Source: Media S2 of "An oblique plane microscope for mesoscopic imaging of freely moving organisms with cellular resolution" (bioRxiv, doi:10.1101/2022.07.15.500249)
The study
The authors build a light-sheet microscope that scans a volume optically, without moving the sample, and test it on beads and on living polyps of the sea anemone Nematostella vectensis carrying different fluorescent reporters.

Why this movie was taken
It is the test of volumetric imaging speed on a live polyp that is free to move in a liquid droplet. The polyp carries Elav>mb-eGFP, used here to show neurons of the nerve net ("mb" is presumably membrane-targeted; the text does not spell it out). There is one panel in greyscale, where brighter means more eGFP signal. Each image is a cropped 3D projection of a volume of 1.56 × 0.78 × 0.24 mm, made of 600 planes taken at 300 planes per second (1 ms per plane, 2 mW at the sample), so one volume every 2 s. The printed clock runs from 00:02 to 00:34, read as min:s, over 17 frames. Scale bar 50 µm. The frames carry no labels for body parts or orientation.

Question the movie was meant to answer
How do the polyp's body shape and position, and the arrangement of its labelled neurons, change over time, if at all, and how well can the labelled cells be followed?

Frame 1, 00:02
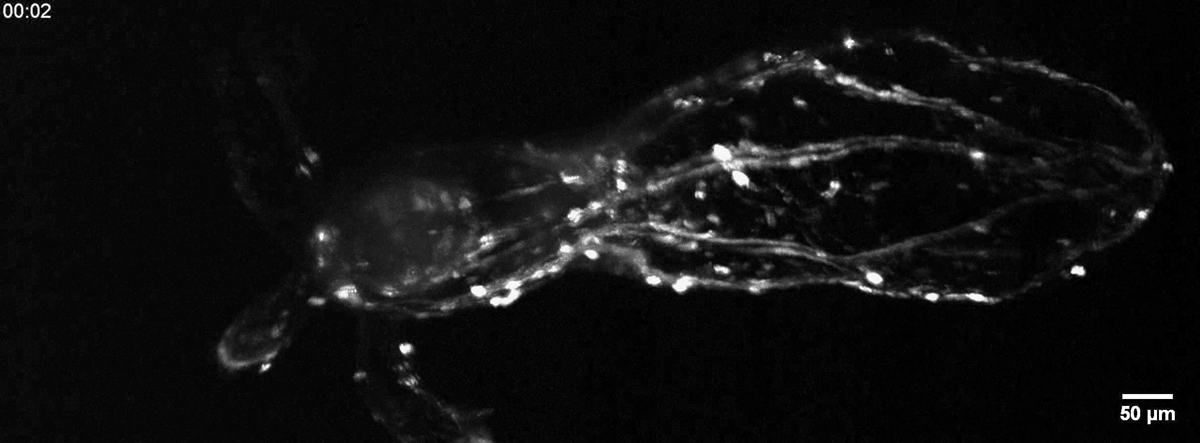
The animal is a young *Nematostella* polyp, a two-layered tube around a fluid-filled gut with a diffuse nerve net and no brain. The tapered projections flanking one end are tentacles, marking the mouth, and the hazy mass behind them is probably the pharynx; the smooth, rounded opposite end is the aboral foot. In this species, ring-oriented muscle in the inner layer narrows the column and longitudinal muscle along the eight mesenteries shortens it, both working against the enclosed fluid as a hydrostatic skeleton.

Elav>mb-eGFP marks a subset of neurons: compact bright somata scattered in the wall, and neurite bundles running the length of the column and converging at the foot. Several run as close parallel pairs, as expected for tracts flanking mesenteries. The reporter shows where neurons are, not when they fire, and muscle is unlabelled, so contraction must be read from how the net deforms.

The polyp is now extended, roughly 0.85 mm without its tentacles, with a waist below the pharyngeal region where the tracts crowd together, and an inflated aboral column where they spread apart. The waist is probably local circular contraction displacing gut fluid aborally. Whether it travels, relaxes or persists is what volumes every 2 s can test.

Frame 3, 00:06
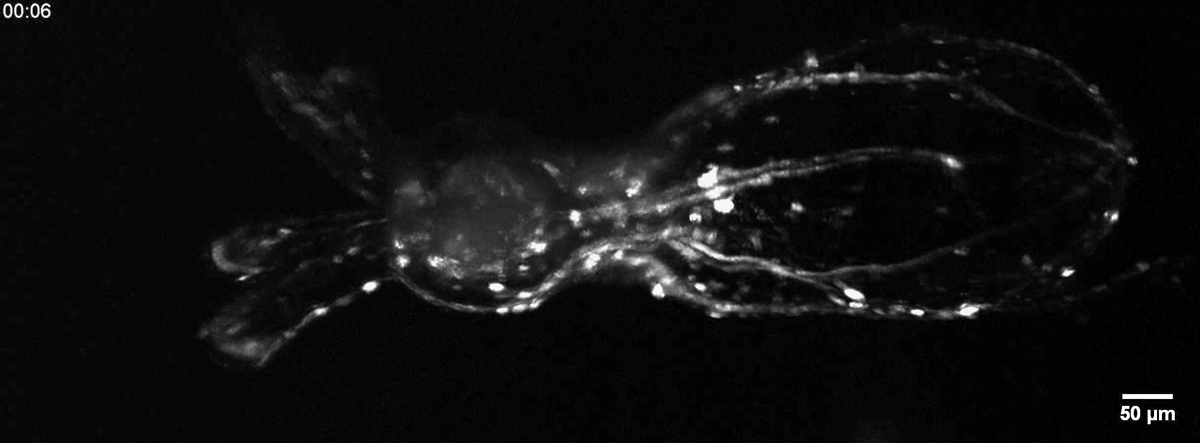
The polyp pulls in its oral half: mouth-to-foot length falls by roughly 13%, mostly in the first 2 s. The large pair of somata astride a central tract divides the loss, with the stretch from mouth to pair shortening by about a fifth and that from pair to foot only slightly, as the pharyngeal region rounds into a bulb. Longitudinal muscle probably contracts orally, and the aboral column widens modestly, consistent with displaced gut fluid, though rolling could contribute.

The waist persists and edges toward the foot: relative to those somata its notch lies about 30 µm closer, slightly more than local shortening explains, and the tracts now crowd together in wall that was open before. This suggests an early peristaltic wave, not yet a proven one.

A tentacle trailing beside the column apparently swings forward within 4 s; its distorted shape midway shows it outran a single volume. The column's neurons ride passively with the wall, remaining individually recognizable.

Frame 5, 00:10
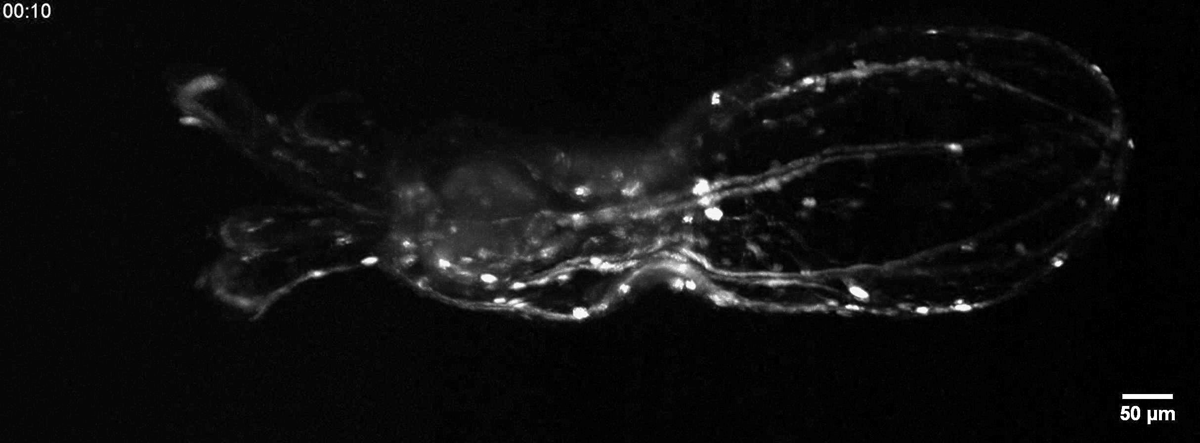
The waist now behaves like a true peristaltic wave: contraction advances toward the foot while the wall behind it reopens. Its notch closes from roughly 90 to 45 µm from the large soma pair, mostly in the last 2 s (about 15–20 µm/s), while the pair barely moves and mouth-to-foot length stays nearly constant. This supports the earlier suspicion, since longitudinal shortening can no longer explain the shift.

The neurons record the relaxation. A bright soma that sat inside the waist apparently moves about 40 µm outward with little axial travel, while a soma on the central tract hardly shifts. That divergence favours local widening over simple rolling. The tract beside it now lies well inside the bulging outline.

Probably ring muscle relaxes orally as the next zone contracts, letting gut fluid refill the reopened segment. The aboral column shows no clear further swelling. The swung tentacle holds its forward posture, so its motion is separable from the column wave.

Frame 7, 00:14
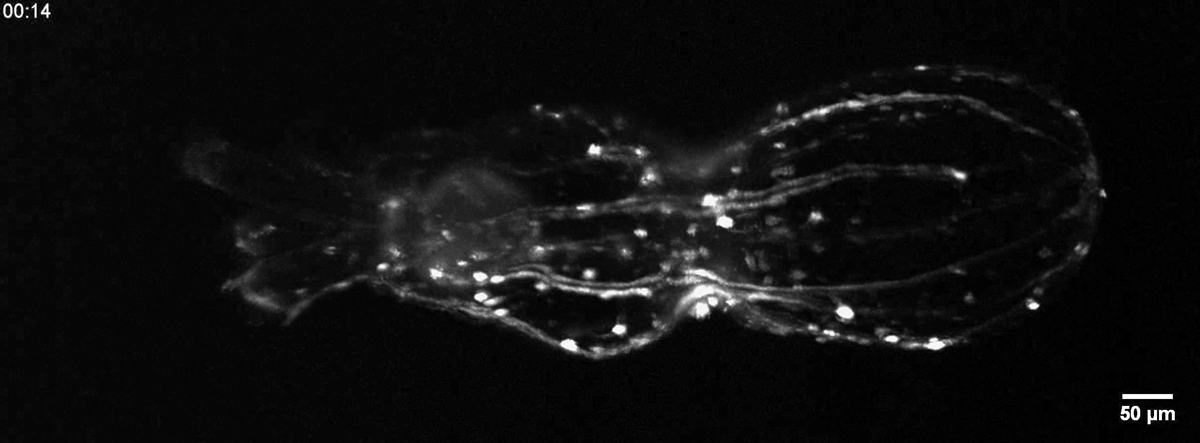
The peristaltic wave continues toward the foot, but in steps: the waist refills first, then the contraction advances. Across the reopening oral segment, two wall somata apparently separate from roughly 115 to 190 µm, mostly in the first 2 s, when the notch makes no net headway. In the next 2 s it advances about 40 µm (20 µm/s) and draws level with the large soma pair. A soma on its oral flank is left behind in open wall, so contraction is passing through the tissue rather than the wall sliding. Both sides now indent at the same level, as ring-muscle contraction should produce.

Shortening has switched ends: the pair-to-foot stretch loses about 9%, mostly late, at similar width, while mouth-to-pair lengthens slightly. Gut fluid is probably returning orally through a waist that narrows but does not seal, favouring mixing over one-way pushing; foot tilt could contribute. Most somata remain traceable, but those crowded in the notch become ambiguous.

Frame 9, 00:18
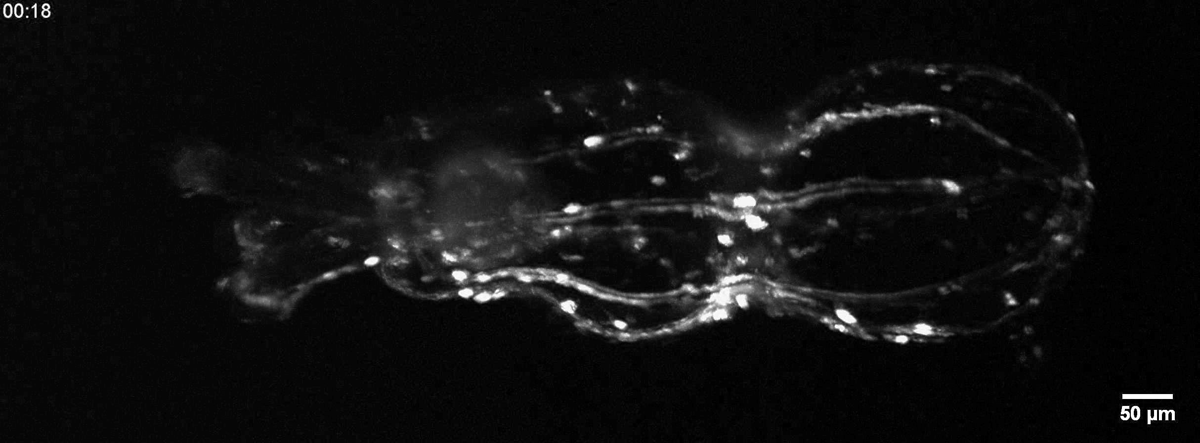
The polyp now carries its waist toward the foot largely by moving the wall itself: relaxation and stretch behind, shortening ahead. The large soma pair shifts about 30 µm aborally, accounting for well over half of the notch's advance, so the earlier picture of contraction passing through nearly stationary wall does not hold here.

The neurons localize the strain. Along the central tract, the stretch from an oral soma to the pair lengthens steadily from roughly 135 to 175 µm, while the stretch from the pair to the soma at the tract's aboral end shortens from about 240 to 200 µm. Beyond that soma, toward the foot, spacing hardly changes, and total body length holds. Longitudinal muscle probably contracts just ahead of the ring as oral muscle relaxes, though tilt could exaggerate the strain.

The aboral chamber shortens without widening, so fluid probably continues leaking orally through the waist. A shallow indentation forms below the pharynx on one flank, perhaps a second contraction, but bending or rolling could mimic it.

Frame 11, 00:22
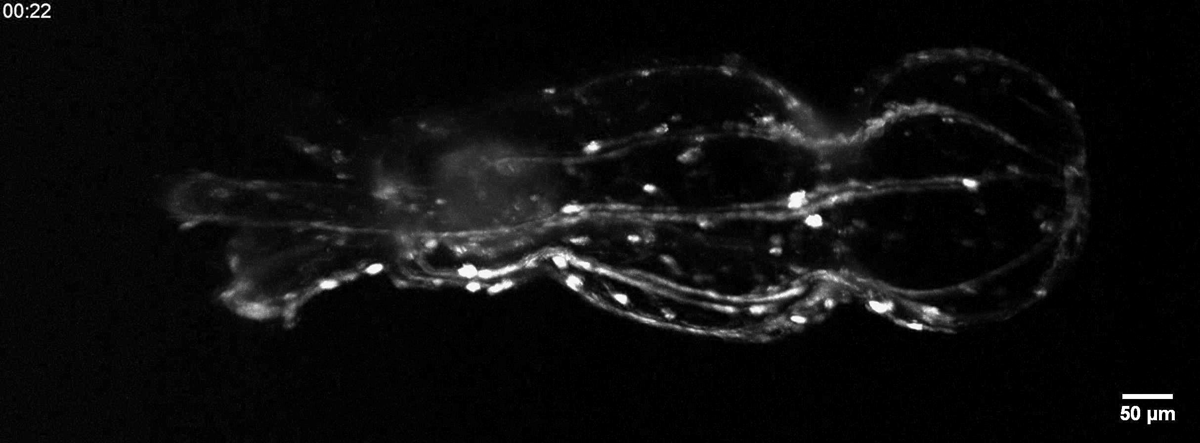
The polyp drives the peristaltic wave past the large soma pair, showing that wall transport and moving contraction work in alternation. In the first 2 s the waist and pair move aborally together, about 30–35 µm; in the next 2 s the waist advances about 40 µm while the pair moves only about 20. It now lies just aboral of them.

Behind it, the central-tract stretch from the oral soma to the pair lengthens from roughly 170 to 225 µm, and crowded somata and tracts on one flank fan apart as ring muscle relaxes. Ahead, the pair-to-end-soma stretch shortens by about 15%, and shortening now also reaches the last stretch to the nearly stationary foot, though tilt could contribute.

The aboral chamber loses about a quarter of its length without clear widening, while the oral column fills out: stronger evidence for fluid passing orally through the open waist. The indentation below the pharynx deepens on one flank only, favouring bending or rolling over a second ring.

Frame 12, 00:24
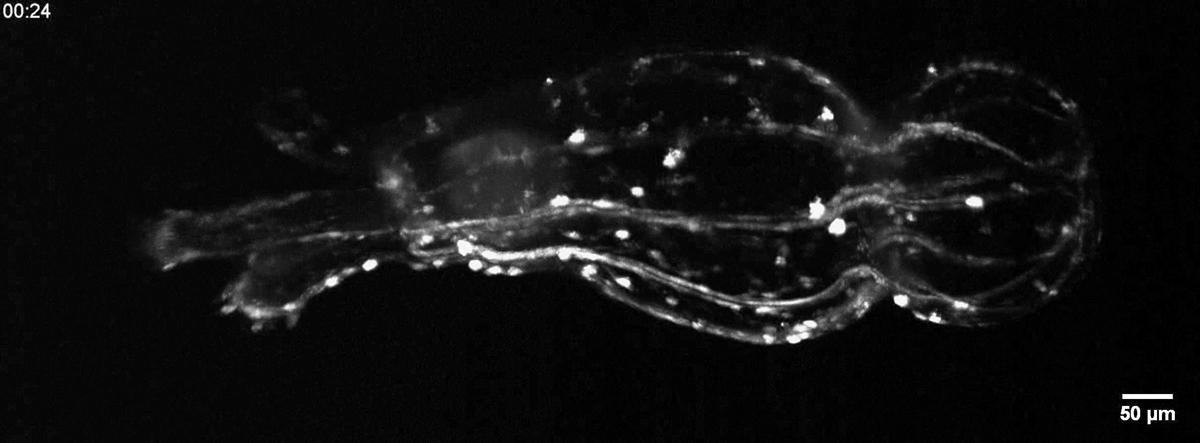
The polyp keeps its peristaltic wave advancing toward the foot, with moving contraction now outpacing wall transport. The waist gains roughly 35–45 µm in 2 s (about 20 µm/s) while the large soma pair follows by only about 20 µm, so ring contraction is being handed to fresh aboral wall.

The neurons pin the stretch to the segment just behind the wave: distance from a mid-column soma to the pair grows from roughly 155 to 190 µm, while spacing between more oral somata barely changes. Ahead, the pair-to-end-soma stretch shortens by about 11%, but the last stretch to the foot holds, so shortening there did not continue.

The aboral chamber shortens and narrows slightly as the oral column widens by several percent, further supporting oral return of gut fluid. The flank indentation below the pharynx flattens, again favouring bending or rolling over a second ring. A faint additional tract in the aboral chamber probably reflects rolling or tilt rather than new growth.

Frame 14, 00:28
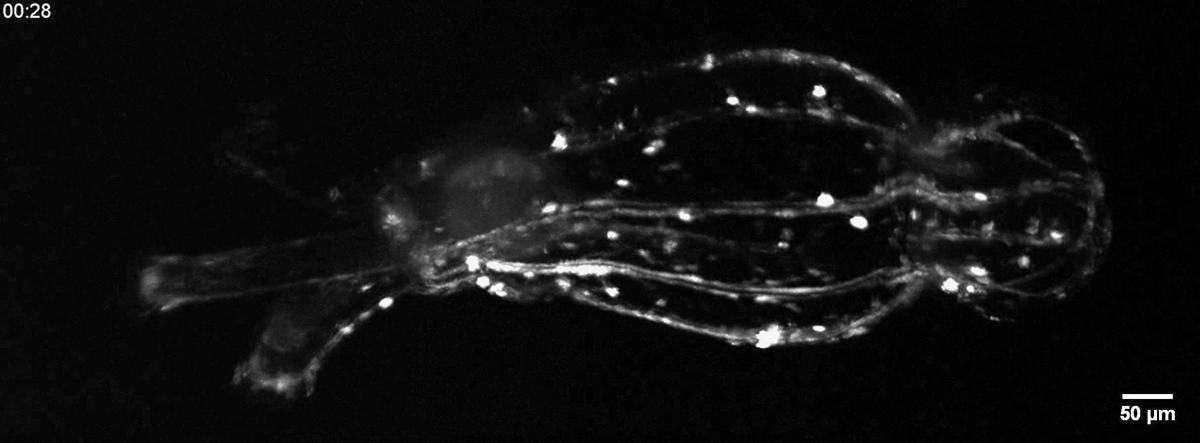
The polyp's peristaltic wave nears the foot at about half its earlier pace: the waist gains roughly 45 µm in 4 s (about 11 µm/s), while somata on the central tract move under 10 µm. Along this tract, ring contraction is therefore passing through nearly stationary wall. Pair-to-end-soma spacing holds, so longitudinal shortening ahead of the wave has paused there.

Behind the wave, the wall keeps stretching. Mid-column somata drift orally, lengthening their distance to the pair from roughly 190 to 210 µm. The pair itself spreads from about 27 to 39 µm, so it no longer serves as a single marker.

The flanks behave differently: a soma just ahead of the notch on one side travels about 50 µm aborally, while several on the opposite side move orally. This suggests bending or rolling, supported by the oral end and tentacles tilting sideways.

The aboral chamber shortens by about 15% and visibly narrows, while the oral column lengthens at steady width. Fluid is probably still returning through the waist, which stays open at near-constant width. At 00:26 labelled strands with bright somata lie beside the foot for a single volume, apart from the column in projection. They are probably another labelled animal's tissue, since this polyp's visible tentacles lie at the opposite end.

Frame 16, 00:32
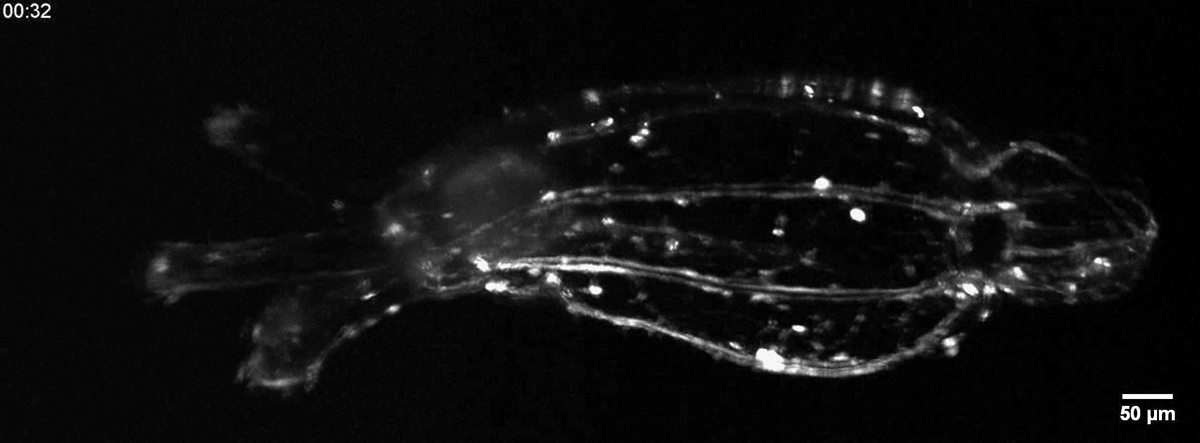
The polyp sends its peristaltic wave into the last stretch before the foot, and the aboral end now elongates instead of shortening. The waist advances about 55 µm in 4 s (roughly 14 µm/s) while the large soma pair hardly moves, so contraction is passing into new wall.

The neurons show that strain has reversed ahead of the pair. Pair-to-end-soma spacing grows from about 155 to 180 µm and end-soma-to-foot from about 130 to 150 µm, mostly in the last 2 s, as the kinked central tract straightens. Oral of the pair, spacing holds. The foot tapers and mouth-to-foot length rises by about 7%. Probably ring contraction squeezes the narrowing chamber lengthwise as longitudinal muscle relaxes, though the foot untilting could contribute.

The oral column keeps its width while gaining length, consistent with continued oral return of fluid through a waist still about 120 µm wide. Near-face tracts and the column's outline shift in opposite directions, indicating rolling.

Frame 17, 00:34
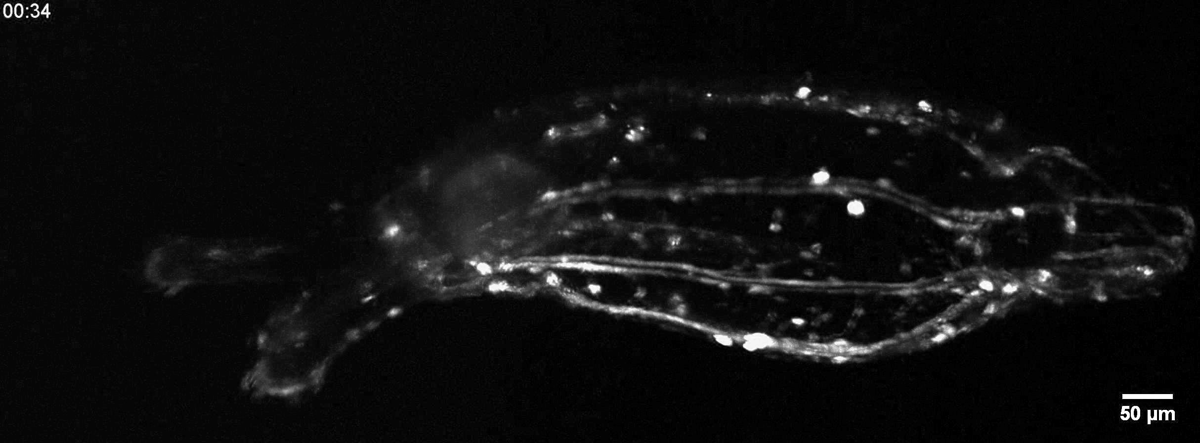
The polyp now extends its foot faster than the peristaltic wave advances. The foot moves out about 35 µm in 2 s while the waist gains roughly 25 µm, so the chamber ahead lengthens slightly and mouth-to-foot length rises by about 5%.

The neurons place the stretch in the last segment: spacing from end soma to foot grows by about 15%, from pair to end soma by only 5–8%, while the pair stays nearly fixed axially. Probably ring muscle keeps the aboral end slender as longitudinal muscle relaxes, though untilting remains possible.

The mid-column apparently narrows by about 8%, but the aboral chamber stays as slender as before, so nothing here shows gut fluid moving back toward the foot. Rolling of a column that is not perfectly round is the likelier cause: one flank's tract merges with the outline, and a soma inside the opposite outline apparently reaches its edge.

The waist stays open, and the movie ends before the wave finishes. Many column somata remain traceable. A faint tentacle, already nearly lost at 00:30 and visible again at 00:32, is gone once more, and the base of a second tentacle fades while its tip remains. Tentacles passing out of the imaged depth explain this better than withdrawal.

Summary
The polyp works as a fluid-filled tube. Ring muscle narrows it, longitudinal muscle shortens it, and relaxing segments refill with gut fluid. Elav>mb-eGFP marks a subset of neurons that ride in this wall, so they report strain, not firing or muscle activity.

At 00:02 the polyp is extended, with a waist below the pharynx. By 00:06 its oral half has shortened. From 00:10 the waist behaves as a peristaltic wave: it draws level with the large soma pair by 00:14, lies aboral of it at 00:22, and nears the foot by 00:34. It covers roughly 430 µm in 32 s, about 13 µm/s on average, unevenly. Behind it the wall widens and stretches; ahead, the aboral chamber shortens until about 00:30, then lengthens slightly as the foot tapers and extends. Mouth-to-foot length falls from roughly 850 to 700 µm and recovers to about 800 µm. Gut fluid probably returns orally through the open waist.

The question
The movie answers clearly for shape and position: one contraction passes from below the pharynx to near the foot (00:02, 00:10, 00:22, 00:28, 00:34), with shortening, late elongation, tentacle movement and probable rolling. The neurons' arrangement deforms but shows no clear rewiring. The large pair goes from aboral of the waist to oral of it, so contraction crosses tissue as well as carrying it.

It answers partly for tracking. Bright, isolated somata can be followed by eye at 2 s per volume. Crowded somata become ambiguous in the waist (00:14), rolling hides or superimposes others, and a swinging tentacle outran one volume (00:02–00:06). Tentacles also fade in and out, probably by leaving the imaged depth (00:30–00:34), and labelled strands beside the foot, probably from another animal, last only one volume (00:26). Projection leaves depth and tilt unresolved.

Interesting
1. The wave alternates between carrying the wall (00:14–00:18) and passing through nearly stationary wall (00:24–00:28). Ring and longitudinal muscle may be coordinated in shifting phase. Moderately sure, as tilt could contribute. Test: track somata in 3D in polyps with labelled muscle and a calcium reporter, then silence neurons to see whether the wave needs them.

2. The waist never visibly seals while the aboral chamber shrinks and the oral column fills. If the column is round, the outlines give a nearly constant total volume from 00:10 to 00:34 (roughly 29–33 million µm³) as the aboral share collapses and the oral share grows. The wave may thus mix gut contents rather than expel them. *Nematostella* can also release fluid through a pressure-sensitive aboral valve (PMC13089338), but no large net loss is evident here. Moderately sure about open passage and oral return, unsure of the flow itself. Test: follow fluorescent beads in the gut and measure chamber volumes in 3D.

3. The central tract between the pair and its aboral end soma shortens from about 250 to 155 µm, then re-extends, without visible breakage; a kink near the waist straightens by 00:32. Neurites may be elastic or finely folded. Sure of the projected change, unsure of mechanism. Test: sparse labelling at higher resolution during imposed stretch, or laser-cutting a tract to measure recoil.

